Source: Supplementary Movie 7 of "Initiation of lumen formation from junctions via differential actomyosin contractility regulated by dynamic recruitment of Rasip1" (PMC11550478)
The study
The authors film endothelial cells in living, anaesthetised zebrafish embryos as a new vessel, the dorsal longitudinal anastomotic vessel, forms. They study how junctional proteins and apical (lumen-facing) membrane come to occupy separate compartments, and test what the protein Rasip1 does in this.

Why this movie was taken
It is the wild-type reference for matching movies of rasip1 mutants. The embryo expresses Cdh5-Venus, a fluorescent reporter of VE-cadherin, the main endothelial cell-cell adhesion protein. It is shown in a single greyscale panel, where brighter means more Cdh5. The paper treats the Cdh5-labelled boundary as the cell-cell junction and the area it encloses as the apical compartment. Imaging was by confocal microscopy from 32 hours post-fertilization. The printed clock runs from 0 to 2880 s (48 min); about 49 distinct frames suggests roughly 60 s per frame (inferred). There is no scale bar in the frames shown. The rounded hazy patch at upper left is not identified.

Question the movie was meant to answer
In a normal embryo, how is Cdh5 distributed between the junction and the apical compartment, and how does it move over time?

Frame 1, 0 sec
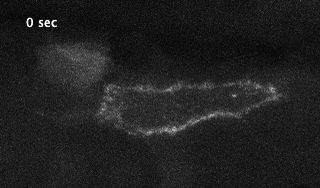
Two endothelial cells in the roof of the embryo's trunk have joined, and their contact is already organised as a closed, elongated ring of VE-cadherin. In zebrafish, the dorsal longitudinal anastomotic vessel forms when tip cells of neighbouring segmental sprouts touch. Cadherins on the two cells bind each other across the gap and couple through catenins to actin, and the first contact spot opens into a ring. The membranes facing each other inside the ring become apical, and the lumen opens between them. This requires adhesion proteins to be cleared from the centre and held at the rim. Rasip1, known from other work as a Rap1 effector that restrains Rho-driven contractility, is the candidate regulator; this wild-type embryo sets the baseline.

Here the separation is largely in place. Cdh5 is concentrated in a continuous but patchy rim, while the enclosed apical compartment is dim apart from one small punctum near the tapered end, which could be a leftover cluster or an endocytic vesicle. The junction is broad and frayed at the blunt end, perhaps because the membranes overlap or tilt there, or because the junction is being remodelled. Cdh5 alone cannot show whether a lumen is open, and one frame cannot show which way the protein moves.

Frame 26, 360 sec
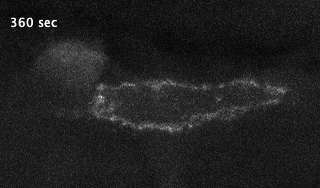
The endothelial junction is being remodelled while it stays closed, and the apical compartment stays low in VE-cadherin. Turnover is clearest at the blunt end. There, the broad, frayed Cdh5 resolves by about 120 s into an outer rim and an inner strand; the strand then shortens and breaks into clusters, leaving only a haze by 360 s. The outer rim gains little ground, because much of its small shift is shared by the surrounding tissue, which drifts the same way. One explanation is junction-based lamellipodia, known from this vessel: a cell protrudes, forms a new junction ahead of the old one, and the two are drawn together [PMC6119192]. Without clear advance, the old strand may equally be disassembling in place, and tilting membranes could also look doubled.

Along the sides, Cdh5 clusters redistribute, and the lower junction loses its bright, smooth stretch and becomes more broken. The apical punctum moves gradually from the tapered end toward mid-compartment, by more than the drift explains, and dims. That argues against direct delivery to the nearest junction and fits a mobile cluster or vesicle, although defocus could explain the dimming.

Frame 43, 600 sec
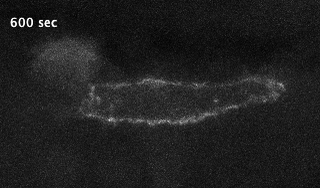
The endothelial cells are reshaping their shared junction: the ring becomes slightly longer and narrower as its lower side loses its angular bend and pulls into a smooth, shallow curve. Along that side toward the tapered end, broad, ragged Cdh5 condenses into a thinner line. Junctional tension, perhaps from actomyosin, together with cadherin clustering could do this, but neither is labelled, and a change in membrane tilt could contribute.

Remodelling now involves both ends. At the blunt end, the bright cluster disperses into weak strands while the lower corner extends outward, mostly after 480 s; the end junction is faint enough that its continuity is uncertain. At the tapered end, the point broadens and an inner Cdh5 strand appears behind the outer rim, resembling the earlier doubling at the other end.

The apical compartment keeps only a dim, diffuse signal. Its punctum persists, nearly stationary and flickering in brightness, so its earlier dimming was probably not progressive clearance.

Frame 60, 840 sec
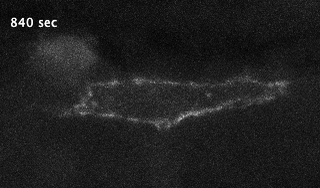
The endothelial cells are now pushing or pulling their shared junction outward at discrete points, so the smooth curve of the lower side was only transient. Mid-way along that side, the VE-cadherin line begins to kink by 720 s. By 780 s it splits into an inner strand and a small outer loop, and by 840 s the loop has become a pointed outward bulge. The bulge forms directly over a faint, broad column of signal that has run away from the lower side since the start, most likely the stalk of the connecting segmental sprout. A junction-based lamellipodium could place new adhesions here, but in this vessel those mostly point along the vessel axis [PMC6119192], whereas this bulge points sideways; local pulling or membrane tilt could look similar. Toward the tapered end, the adjoining junction stays bright and straightens, perhaps under tension.

The ring is also lengthening. The lower blunt corner draws out along a faint line that already extended beyond it and looks brighter at 720 s, and the tapered tip advances slightly by 840 s. The apical compartment stays low in Cdh5; its flickering punctum first comes close to the lower junction, at 660-720 s, then moves back inward by 780 s without visibly joining it.

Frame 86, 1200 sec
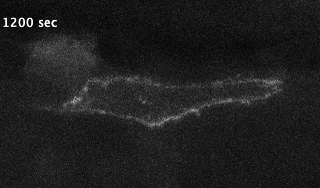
The endothelial cells broaden the bulge on their lower junction and then begin to draw it back. The outward loop widens into a patch of diffuse VE-cadherin by 1020 s and reaches farthest out at about 1080 s. It then condenses into a single V-shaped line by 1200 s, with no inner strand left, while losing about half its depth. In the lamellipodial cycle known from this vessel, diffuse cadherin fills the protrusion, then the old junction is pulled forward to merge with the new one [PMC6119192]. The diffuse phase fits that, but here the outer edge retreats as the line sharpens, so withdrawal of the overlap, perhaps by junctional tension, is at least as likely. The blunt end keeps its gain: it fills with diffuse Cdh5 by 1140 s and sharpens to a bright oblique rim by 1200 s, slightly farther out, with a faint projection still beyond it. The tapered tip gains no further ground.

The apical compartment stays low in Cdh5. Its punctum drifts toward the lower junction after 960 s and is lost after 1140 s, so delivery to the rim is possible, as is defocus. A faint pair of puncta at 1200 s, nearer the blunt end, is probably separate.

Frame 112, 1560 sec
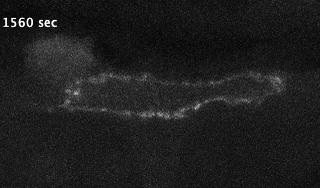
The endothelial cells flatten the rest of the outward corner on the lower junction: by about 1320 s its V has relaxed into a rounded, then flatter contour with a bright, patchy band of VE-cadherin. A local protrusive force may have ended, or tension along the junction may have straightened it while clusters gathered there. In this vessel, pulses of junctional myosin are known to straighten junctions after the compartment expands [PMC11564304], but myosin is not labelled here.

The ends change shape more than length. The tapered end blunts by 1440 s into a short cross-junction, then accumulates broad, clustered Cdh5. At the blunt end, the oblique rim turns steeper as its upper corner moves outward, and after 1440 s it loosens into paired clusters, perhaps another round of junction doubling. The faint projection beyond it breaks up, leaving an isolated punctum.

The apical compartment remains low in Cdh5. A punctum is visible again at 1260-1320 s close to where the earlier one vanished, and farther from the lower junction. If it is the same one, it had left focus rather than been delivered to the rim. A pair nearer the blunt end shows at 1380 s, then none is clear; their fate is unresolved.

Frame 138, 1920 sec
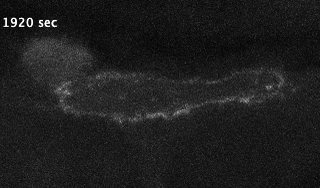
The endothelial cells begin to enlarge the apical compartment. Until about 1500 s the ring had lengthened while narrowing, so the enclosed area hardly changed; now it widens along most of its length, by roughly 15-20% by 1920 s, while the blunt end also moves outward. The paired VE-cadherin clusters at that end advance together, mostly before 1740 s and by more than the tissue drift explains, keeping their spacing until Cdh5 bridges them from about 1800 s. That fits a stretch of junction sliding, pushed by protrusion or pulled from outside, but an old and a new strand advancing in step would look alike. The upper corner behind them becomes faint enough that continuity is uncertain. Widening could reflect lumen expansion, but no lumen marker shows this.

On the lower side, the outward bulge shifts toward the blunt end from about 1680 s, while the step toward the tapered end straightens and stays rich in Cdh5, probably under tension.

At the tapered end, clustered Cdh5 separates into a thin outer rim and an inner cluster by 1920 s, another doubling without clear advance. The apical compartment remains low in Cdh5, so segregation persists while its border moves.

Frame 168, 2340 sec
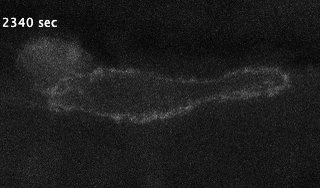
The endothelial cells extend both ends of their junction and leave VE-cadherin clusters behind in the apical compartment. At the blunt end, a bright cluster separates from the rim by 1980 s and stays nearly in place as the outer rim moves outward, then fades after 2100 s. The inner cluster at the tapered end behaves similarly while the tip advances, at least as far as the blunt end does once the tissue's drift toward the blunt end is allowed for. In the published lamellipodial cycle the old junction is pulled forward into the new one [PMC6119192]; clusters that stay behind and fade look more like remnants being dispersed or endocytosed, though defocus could also dim them. The lagging cluster also makes sliding of the whole blunt end unlikely now.

The lower side runs through a second, faster cycle: diffuse Cdh5 spreads outward at 2040 s, sharpens into a point by 2100 s, and relaxes into a smooth curve by 2340 s. This point lies nearer the blunt end than the first bulge did, beside the faint sprout column rather than over it. Repeated protrusion followed by tension-driven straightening would explain this.

The faint upper corner regains a thin Cdh5 line, with hazy strands just inside it, perhaps overlapping membranes. Elsewhere the apical compartment stays low in Cdh5.

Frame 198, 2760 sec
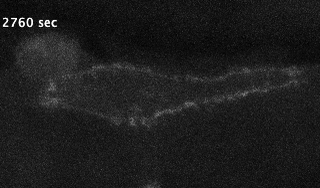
The endothelial cells lengthen their shared junction mainly at the tapered end, where the tip advances gradually. By 2700 s the VE-cadherin there forms a short cross-junction; by 2760 s the sides reach farther but the cap is faint, so closure is uncertain. The adjoining lower side pulls nearly straight and stays rich in Cdh5, as expected for a junction under tension.

The lower bulge enters a third cycle: it sharpens to a point by about 2460-2520 s, broadens by 2580 s, and by 2760 s breaks into clusters with haze just inside. It starts where the second cycle did and spreads back toward the faint column below the ring. A compact Cdh5 signal appears within that column from about 2580-2640 s and brightens; it is probably a junction in the segmental sprout. Repeated bulging in this region suggests that the sprout connection pulls there or that cells move toward it, but no force is reported here.

At the blunt end, hazy inner strands give way to two dense clusters, and the frayed upper side consolidates into one line by 2700 s, perhaps as overlapping junctions merge. The apical compartment otherwise remains low in Cdh5.

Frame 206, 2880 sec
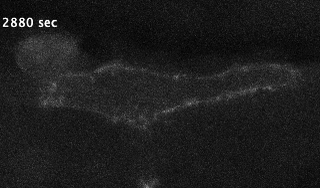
The endothelial ring shows a closed VE-cadherin cap at its tapered end again: the sides, which looked open at 2760 s, are joined by a faint cap at 2820 s and a broad, rounded one by 2880 s, with no further advance. As the gap shows in only one frame, the cap may simply have left focus, or new adhesions may have filled a brief break.

The lower bulge continues its third cycle, as separate clusters merge into a diffuse patch and its vertex moves slightly outward by 2880 s, again as expected for overlapping membranes in a protrusion. The Cdh5 signal below it brightens at the foot of the faint column, whose haze reaches up to the bulge. The bulge therefore sits where the probable segmental sprout meets the ring, but pulling by that sprout remains a guess. Near the blunt end, the upper junction becomes a clearer thin line, then steps with a short inward spur, while the lower end cluster spreads.

Over 48 minutes, Cdh5 stays mostly in a constantly remodelled rim, with transient puncta and strands inside. Wild-type segregation thus persists while its border is rebuilt; what maintains it, and whether Rasip1 does, is not reported by this movie.

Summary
Endothelial cells building this vessel share a ring-shaped junction that holds VE-cadherin at its rim and encloses a Cdh5-poor apical compartment. The ring is already present at 0 s, so its formation was not filmed. Over 48 minutes it lengthens by roughly 40%. The whole tissue drifts toward the blunt end; allowing for that, both ends advance, the tapered one at least as much. The ring first narrows as it lengthens, so the enclosed area hardly changes until about 1500 s; it then widens, and the area grows by about a third.

The junction is remodelled throughout. Cdh5 broadens or doubles, then condenses, at the blunt end (0–360 s and repeatedly later), at the tapered end (480–600 s, 1800–2340 s) and on the lower side. There a bulge forms at about 720–840 s, reaches farthest at 1080 s, recedes as it sharpens by 1200 s and is flat by 1560 s; further cycles begin near 2040 s and 2460 s. At the ends this resembles junction-based lamellipodia, which recur about every 6 minutes along the vessel axis [PMC6119192]. The sideways bulge fits less well, and actin, tension and membrane tilt were not measured. Lumen opening cannot be judged.

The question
The movie answers this partly. The distribution is clear: Cdh5 is concentrated in a patchy rim, 2.3 to 3 times as bright as the enclosed compartment (above the level outside the ring) from start to end. In the matching rasip1 mutant movies, Cdh5 clusters fill the enclosed area and the rim hardly stands out. Movement is clear only for the rim and larger clusters, which shift, split and merge within minutes. The main apical punctum (0–1140 s) wanders toward mid-compartment, twice nears the lower junction and is not seen to join it; one reappears nearby at 1260–1320 s. Strands lag inside advancing ends (1980–2340 s). Initial clearance is not shown. Segregation persists during remodelling, but its mechanism, Cdh5 turnover and any role for Rasip1 are untested here.

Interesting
First, the lower bulge recurs three times over or beside a faint column that is probably the connecting segmental sprout, visible from the start and carrying a bright Cdh5 signal by 2640–2880 s. The sprout might pull there, or a cell might protrude toward it. Recurrence in the region is fairly certain; the cause is not. Imaging actin and membrane, then laser-cutting the sprout, would separate these ideas.

Second, inner Cdh5 strands lag behind the advancing ends and then fade, rather than being pulled forward as in published lamellipodia. Old junction may be dispersed or endocytosed. I am moderately sure of the lag, less so that fading is real removal, since defocus could cause it. Volumetric imaging, photoconvertible Cdh5 and an endosome marker would test this.

Third, the rim dims by nearly half per unit length while the ring lengthens, yet its summed signal falls by only about a sixth, no more than the unlabelled-looking hazy patch beside it. A fixed cadherin pool spread along a longer junction would explain this, but bleaching and focus are not separately controlled. Bleach-corrected whole-junction intensity and FRAP would test it.

